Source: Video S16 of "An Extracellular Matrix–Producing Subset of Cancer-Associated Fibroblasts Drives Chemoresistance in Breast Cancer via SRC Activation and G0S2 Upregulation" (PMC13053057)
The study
The authors grow cancer-associated fibroblasts from patients' breast tumours, alone or with breast cancer cell lines, in 3D collagen gels inside microfluidic "tumor-on-chip" devices, add chemotherapy drugs, and film how the cells respond.

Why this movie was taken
It is part of the tests of how the fibroblasts themselves respond to chemotherapy. It shows primary human ECM-myCAFs (extracellular matrix-producing myofibroblastic fibroblasts, from patient #10) cultured alone, with no cancer cells, in 1 µM paclitaxel, a drug that stabilises microtubules. Grey is transmitted light; the fibroblasts carry no dye of their own. Green is CellEvent Caspase-3/7, a reporter that lights up when these caspases are active, a sign of apoptosis. Single panel, 5× objective. The recording lasts 72 h; the methods give one image every 30 min, but the file has about 70 frames, so the interval between them is unsure (roughly 1 h if they are evenly spread over 72 h). No clock is printed. Scale bar 100 µm.

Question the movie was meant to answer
How do the shape, movement and survival of these fibroblasts behave over three days in paclitaxel?

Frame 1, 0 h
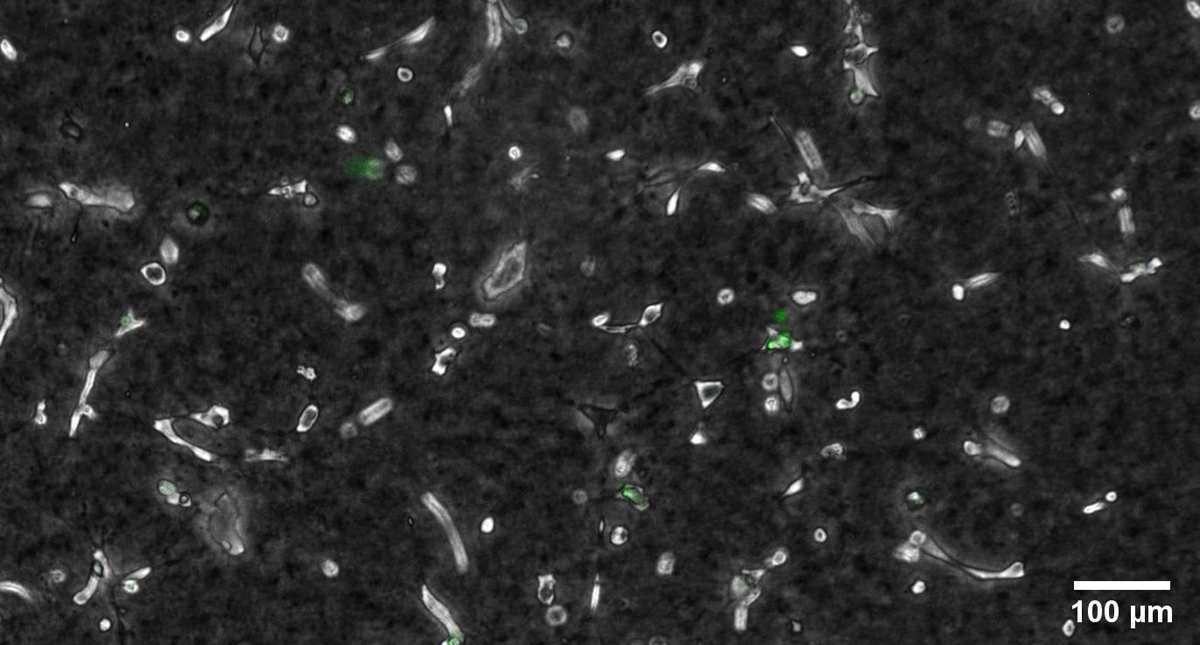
These are primary myofibroblastic fibroblasts from a patient's breast tumour, embedded in collagen with no cancer cells, so any response is their own or comes from their contact with the gel and each other. In other 3D cultures, such fibroblasts extend long protrusions, grip collagen fibres through integrins, pull with actomyosin and remodel the matrix. Microtubules brace these protrusions and carry cargo into them. Paclitaxel binds β-tubulin and suppresses microtubule dynamics, which in dividing cells disturbs the spindle and can cause mitotic arrest, death or exit with abnormal nuclei. Slowly cycling fibroblasts could escape that route yet still lose polarity or move poorly; the movie tests shape, movement and survival together.

At the start the population is mixed. Many cells are already spindle-shaped or branched, some reaching roughly 100 µm and touching neighbours, so they have gripped the matrix and polarised. Many others are compact and round: perhaps not yet spread, dying, or elongated cells seen end-on. Blurred cells lie at other depths in the gel. Caspase-3/7 activity marks only a minority, mostly small or rounded bodies, while most elongated cells lack it. This early death probably reflects handling and embedding rather than paclitaxel, and sets the baseline for later counts. Movement cannot be judged from one frame.

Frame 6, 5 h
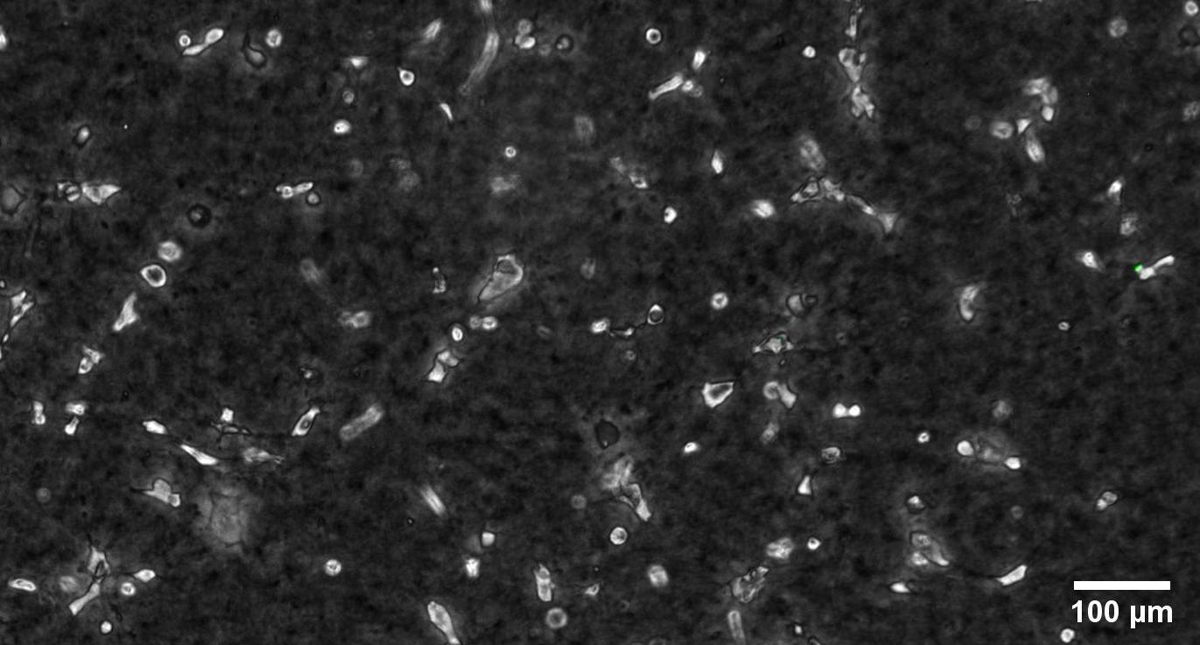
The fibroblasts are mostly losing length rather than dying: they start to pull in protrusions within about three hours, and by 5 h most spans longer than 60 µm and the bridges between neighbours are gone. Cells of intermediate length remain common, so retraction is still under way. The long curved strand in the lower right holds its span until about 3 h, then thins in the middle and parts by 5 h, its material gathering toward the ends. Another strand at the left has already parted into separate bodies, so some long spans may be cells joined end to end. Compact cells stay nearly in place, so this is retraction without much migration.

Paclitaxel probably stops microtubules from renewing and supporting protrusions, letting actomyosin tension draw them in. This is too fast and widespread to require mitosis. In the study's movie of untreated ECM-myCAFs, from another patient and denser, long cells and networks persist over the same hours, which makes handling stress less likely without excluding it.

Caspase-3/7 signal from the start largely fades within two hours, while a few isolated cells light up briefly at 3–5 h. Overall fluorescence also falls at the start of the untreated movie, so part of this fading may be technical and the first-frame count is only a rough baseline. Most shortened cells stay negative, so rounding is not equivalent to apoptosis.

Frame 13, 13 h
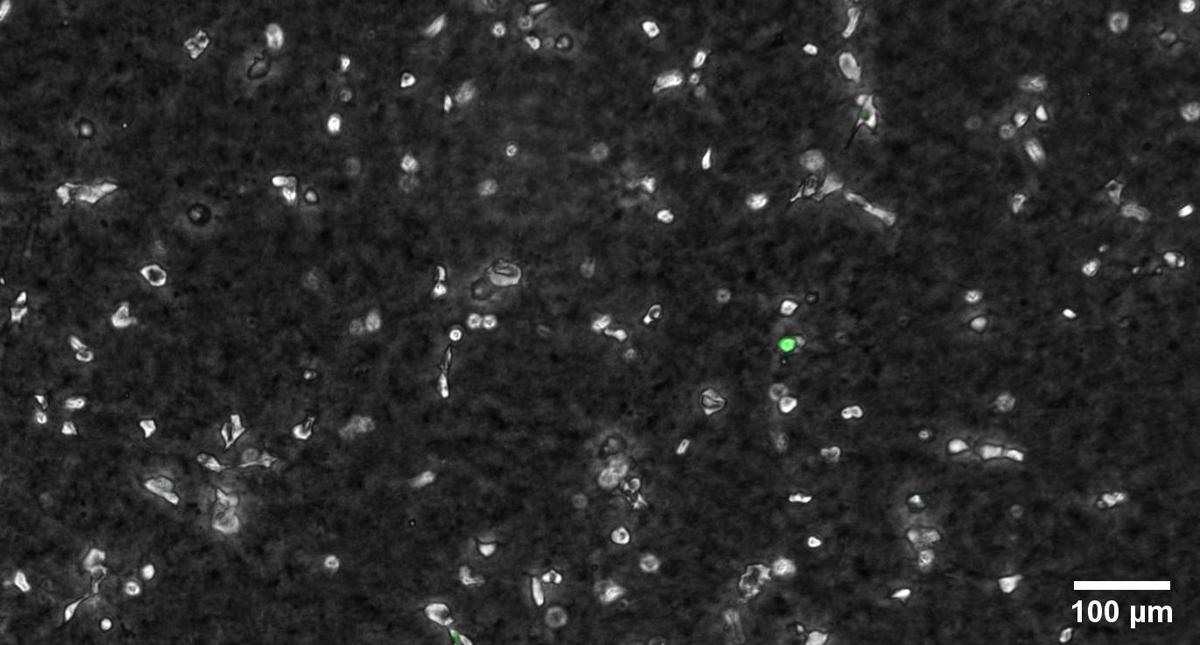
The fibroblasts keep shortening until about 10 h and then settle into a plateau: they stay almost where they were but go on reshaping, so they are alive and contractile without making much headway through the gel. The share of clearly elongated cells has dropped from nearly two in five during the first hours to about one in four. The angular cell near the centre changes its corners from hour to hour and is rounder by 13 h, and the large spread cell above and to its left becomes lobed. Shortening is not universal, since a cell below that one narrows into a slim spindle.

Probably the actin cortex and its gel contacts still work, while stabilised microtubules no longer sustain a lasting front and rear. That would give local shape changes without persistent migration, though a stiff or dense gel could also confine the cells.

Caspase-3/7 activation remains rare. Right of centre, at the site of a branched cell overlain by caspase-positive patches in the first hours, the signal has faded by 6–8 h. What is probably the same cell rounds up by 9 h, turns positive by 10 h and is bright and compact by 13 h, a sustained signal consistent with apoptosis. A weaker one reappears at the lower edge, beside a retracting spindle, where signal was also present at 0 h. Nearly all other compact cells stay negative, which strengthens the separation between shape loss and death.

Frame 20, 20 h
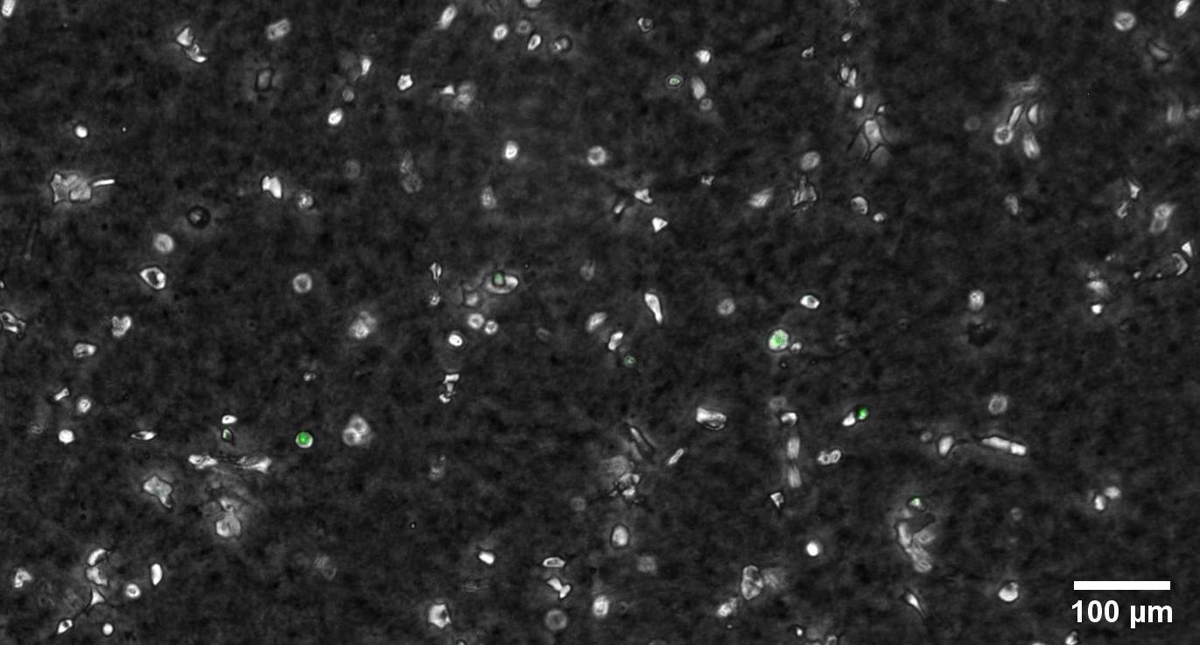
Apoptosis is now reaching more of the fibroblasts, one by one and not in a wave, while most stay negative and keep reshaping. The cell already positive at 13 h peaks at 14 h, when its signal spills well beyond the cell body, probably through blebbing or membrane rupture. By 20 h it is a grainy, patchily labelled remnant. Below and to its right, a two-lobed body separates into two by 14 h. One turns faintly positive at 15 h, is bright at 17–18 h, then shrinks and dims, while its partner stays negative and touches it. They could be daughter cells or just touching neighbours. In the lower left, one cell builds signal slowly from 14 h, flares at 18 h and has almost lost it an hour later; another rounds up from 18 h and is strongly positive by 20 h. The common pattern of slow build-up, sudden flare and fast fall fits caspase commitment followed by membrane failure.

Because some signals collapse within an hour while others linger on remnants, a single frame neither captures all deaths nor shows only current ones. The scattered timing suggests cells differ in their threshold or cell-cycle state.

Survivors still elongate: a cell left of the 13 h positive one lengthens by 20 h, so paclitaxel has not abolished protrusion, though net travel remains small.

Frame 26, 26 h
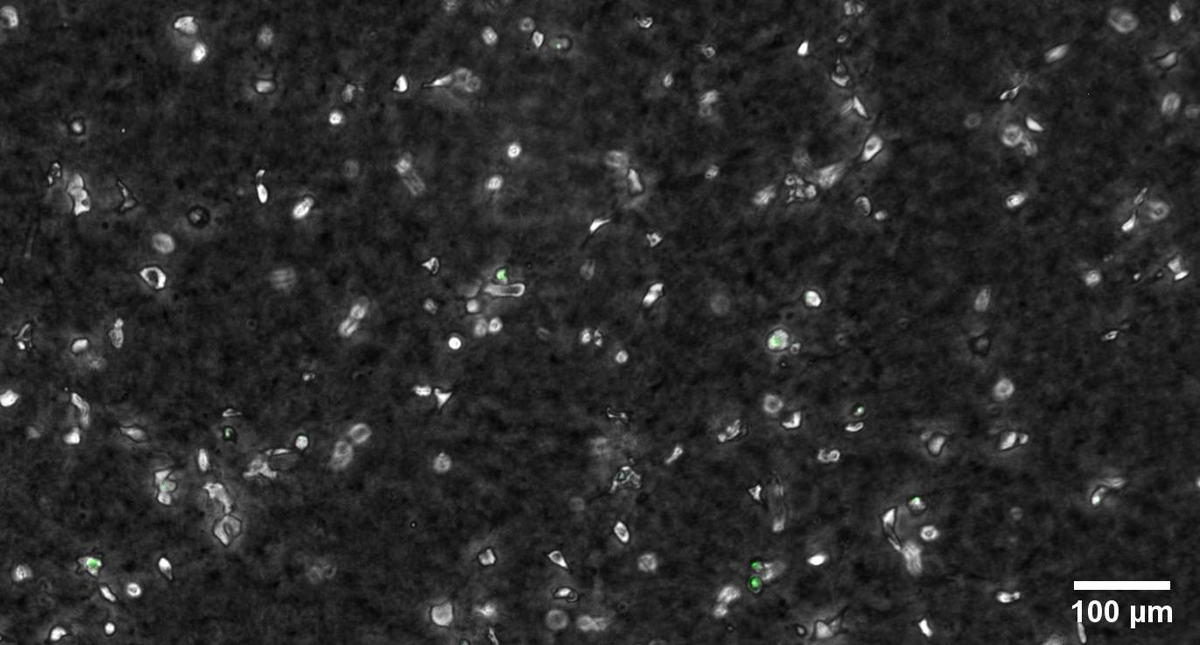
Apoptosis still takes fibroblasts one at a time, while most stay caspase-negative and keep changing shape. The positive cell in the lower left at 20 h loses most of its signal by 21 h, and another near the top flares only at 21 h. A third, in the lower-left corner, builds weak caspase activity from about 22 h, flares at 25 h and is grainy and dimmer by 26 h. This probably reflects caspase commitment followed by membrane failure and reporter leakage.

Two adjacent positive bodies are present near the lower edge by 26 h, either two cells or fragments of one. The remnant left by the 13 h death stays labelled throughout, so some dead bodies hold their signal and are not cleared.

Left of centre, a dying cell brightens over about five hours to a peak at 25 h, without a sudden flare, against a neighbour that stays negative and becomes rod-shaped, arguing against obligatory spread by contact. Right of centre, the partner of the 17–18 h death likewise stays negative beside the shrunken body. Above centre, one slender survivor shifts roughly 25 µm, so paclitaxel leaves some motility, although most cells stay local.

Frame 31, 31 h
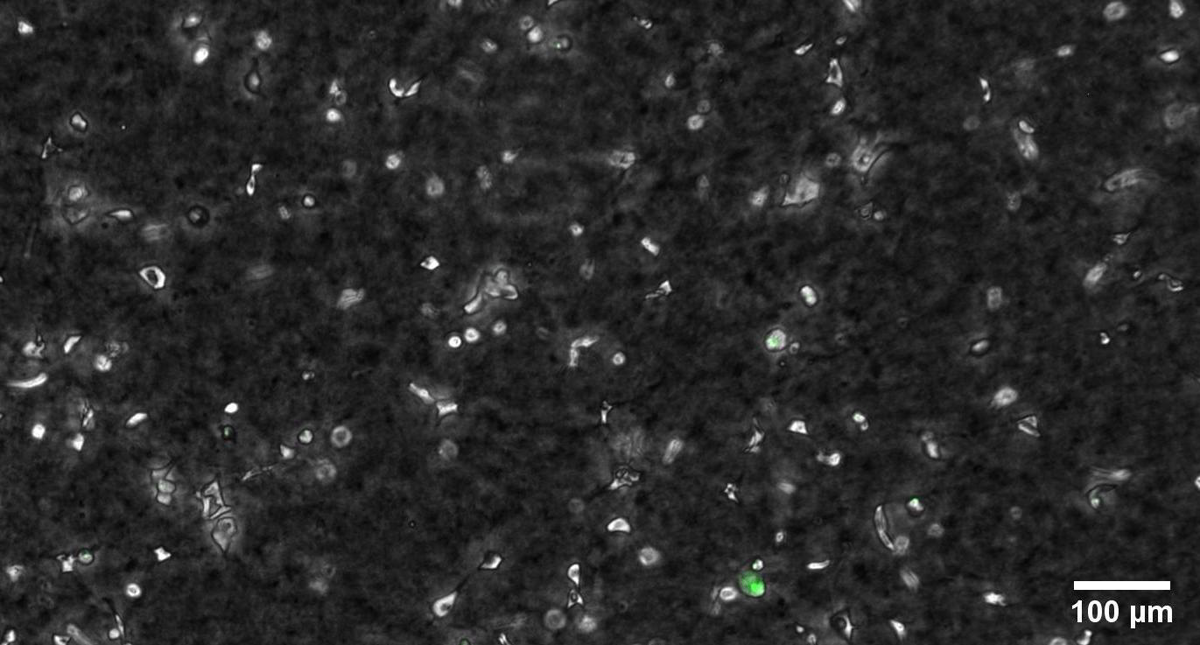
Two fibroblasts, or two sealed parts of one, are finishing apoptosis in sequence, while a few survivors put out protrusions again. Of the adjacent caspase-positive bodies near the lower edge, the upper swells and flares at 28 h, then dims by 29 h; the lower flares only at 30 h and is still diffuse at 31 h. Staggered flares suggest separate membranes failing independently, which favours two cells over fragments without proving it. The dying cell left of centre loses its signal by 28–29 h, yet its touching neighbour stays negative and spreads into a branched shape. Right of centre, the compact remnant of the 17–18 h death persists, and its caspase-negative partner moves back against it by 31 h.

Elsewhere in the lower left, a spread cell draws out into a thin process by 31 h, a compact cell at the left edge lengthens into a crescent, and one near the lower edge extends toward a neighbour. Retraction is therefore reversible in single cells, but not yet across the population: the share of elongated cells stays near one in four, as at 13 h. Actin-driven protrusion over stable, bundled microtubules could explain the new processes, which still bring little net travel.

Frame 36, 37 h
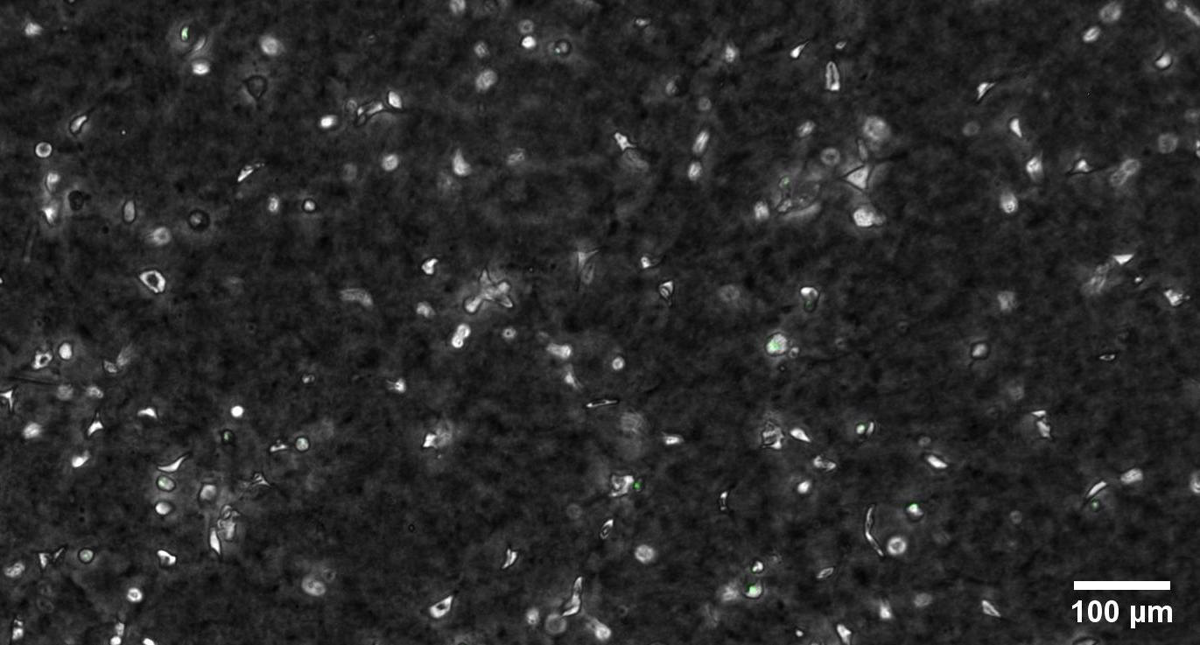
A small fibroblast touching the large spread cell right of centre in the upper gel goes through apoptosis within a few hours: weakly caspase-positive at 32 h, it flares as a round body at 33 h, dims by 34 h and leaves a faintly labelled remnant at the same site. This repeats the earlier sequence of flare and fading, probably caspase commitment followed by membrane failure. The large cell stays largely negative but loses its broad, sharp outline by 35 h, through retraction or a move out of focus, while the next neighbour spreads into a triangle.

Right of centre, the partner of the 17–18 h death curls into a crescent around the compact remnant and remains caspase-negative, so hours of contact with a dead body have not killed it.

Below centre, one survivor turns from a small branched cell into a fan and then a thin rod by 37 h, so its cortex is still reshaping it. In the lower left, the thin process seen at 31 h is gone by 33 h, so regained length can be transient. Probably contractility keeps outpacing poorly stabilised protrusions.

By 37 h only a few small, weak new signals appear, and most cells remain negative. The 13 h remnant is still labelled, so positive spots include old deaths.

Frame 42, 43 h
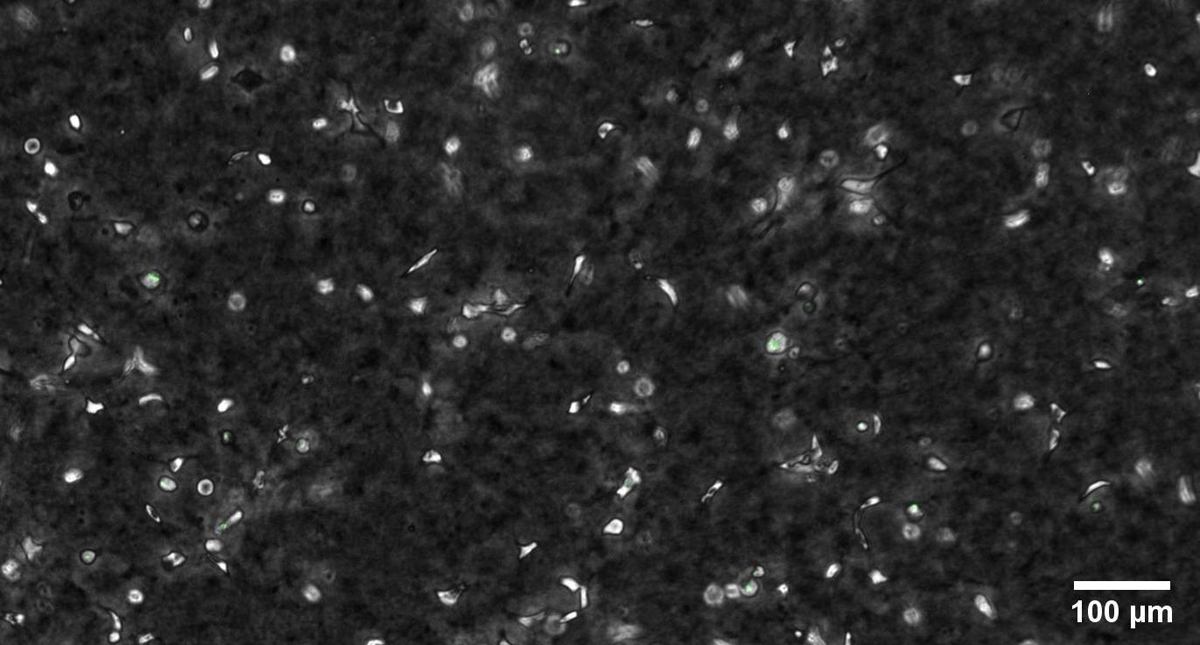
Apoptosis remains sporadic while most fibroblasts keep remodelling, and one death now shows its lead-up. A spread, angular cell in the left part of the gel, caspase-negative at 37 h, contracts and roughens by 38–39 h, stays in place with at most a trace of signal at 41–42 h, then turns clearly positive and rounder at 43 h. Here shape loss precedes detectable caspase activity by several hours, probably because cortical contraction and weakened adhesion come before the reporter crosses its threshold.

Below it, another cell rounds up by 40 h and is still round and negative at 43 h. Mitotic arrest is possible, but without a chromatin marker it could be simple detachment. Nearby, a rod-shaped cell shows a small signal at one end at 43 h, so rounding may not always come first, unless this is debris from a neighbour.

Survivors still polarise: near the centre, several become slim spindles, one drawing out by 39–42 h and shortening slightly by 43 h. This again points to retained actin-driven protrusion with poor persistence.

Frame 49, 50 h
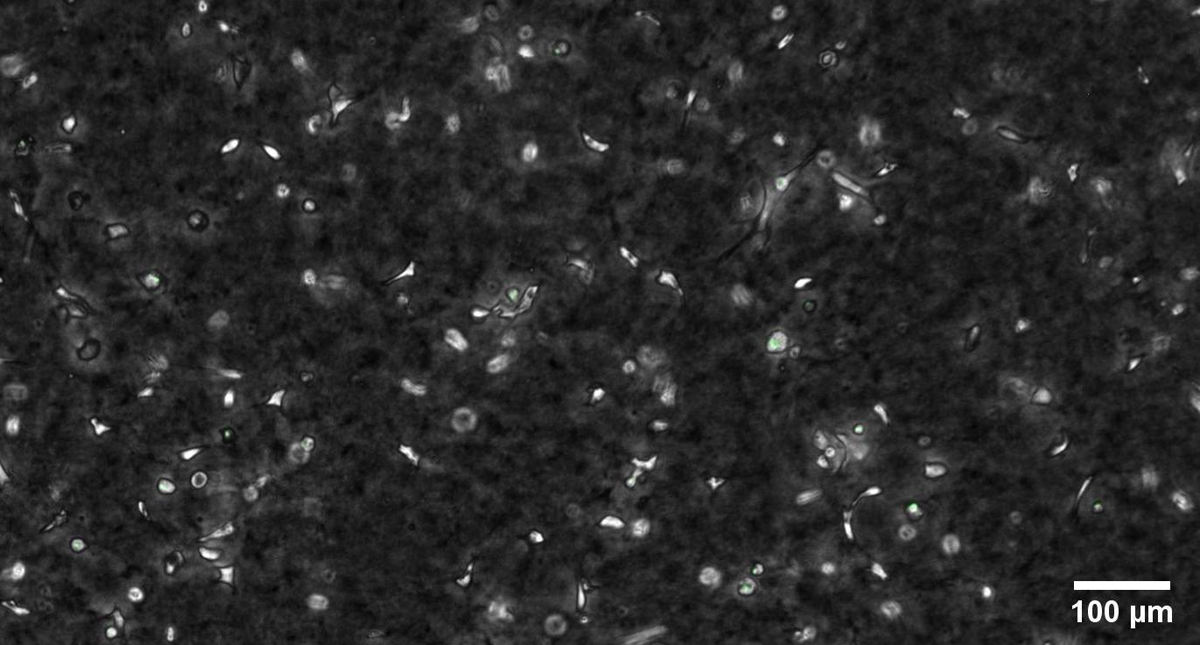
Many fibroblasts are still alive and reshaping at 50 h, and one now makes clear headway. In the lower left, a small branched cell becomes a spindle by 46–48 h, then a triangle, shifting roughly 35 µm in seven hours while a caspase-positive neighbour stays put. In the upper right, dark, slender processes span more than 100 µm by 50 h, though overlapping cells could contribute. Paclitaxel therefore leaves protrusion and traction working, probably through actomyosin, but has not stopped persistence in every cell.

The rod with signal at one end has lost almost all of it by 46–48 h and keeps changing shape, so that signal more likely came from an adjoining dying body; it no longer suggests apoptosis without rounding. The nearby round, negative cell stays round throughout: prolonged mitotic arrest is possible, but so is simple loss of adhesion.

Old remnants account for several of the spots now visible. The signal in the cluster left of centre lies on a compact body at the site of the 20–28 h death, and a small spot on the long-processed cell in the upper right lies where the small fibroblast flared at 33 h. Survivors are therefore reshaping around corpses, and neither spot need be a new death. The cell positive at 43 h stays labelled and immobile.

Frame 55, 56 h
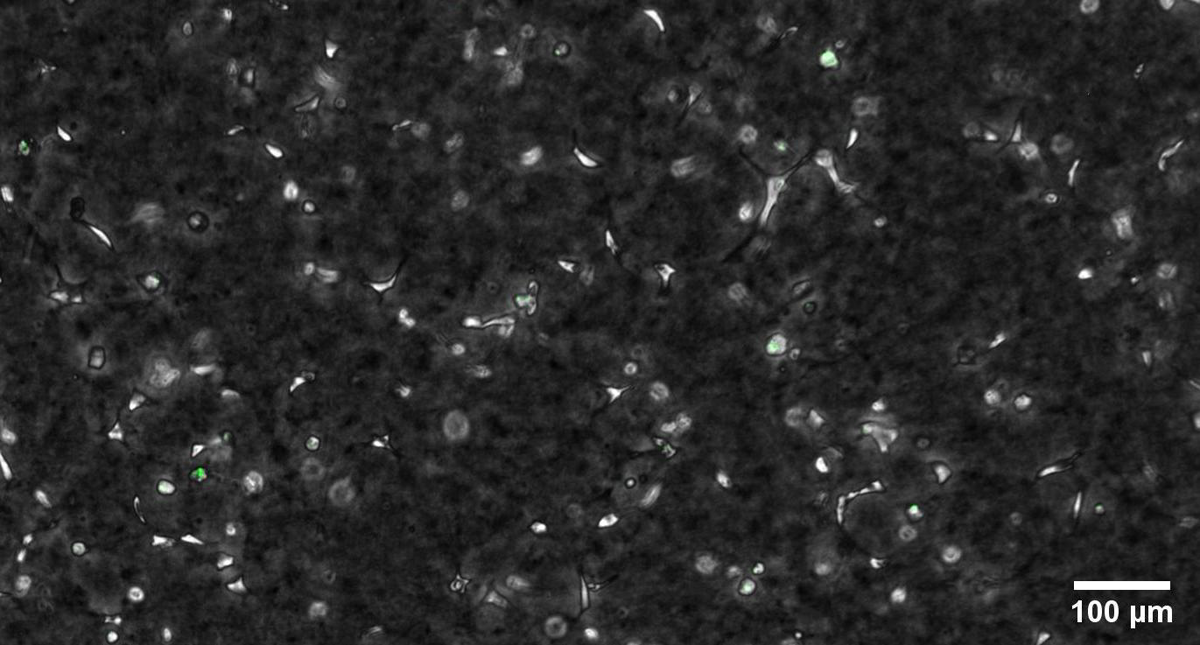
Apoptosis is still picking off single fibroblasts while most stay caspase-negative and active. The most informative death is in the lower left: a round, previously negative cell, apparently the one I followed since about 40 h, turns caspase-positive at 53 h, strengthens and is irregular by 56 h. About 12 h of rounding before caspase activation fits prolonged mitotic arrest ending in death, but also slow loss of adhesion, and nothing here marks chromatin. A compact cell near the top right instead flares within one frame, at 56 h, and a shrunken body at the left edge gains grainy signal, so lead-up times differ.

A survivor now takes hold of a corpse. At lower right, the compact caspase-positive body left by the 17–18 h death lies free of its former partner until a spreading cell reaches it by 53 h, fans out against it and holds it at its margin through 56 h. This looks like the attachment step of apoptotic-body uptake, a capacity known in fibroblasts [PMC5712531], though simple adhesion is possible. The fan stays negative elsewhere.

Other survivors remain contractile. Near the centre, one changes from curved to dumbbell-shaped, then to triangular and four-cornered forms within hours, almost in place. In the upper right, a fibroblast keeps its long processes throughout, so some protrusions are durable.

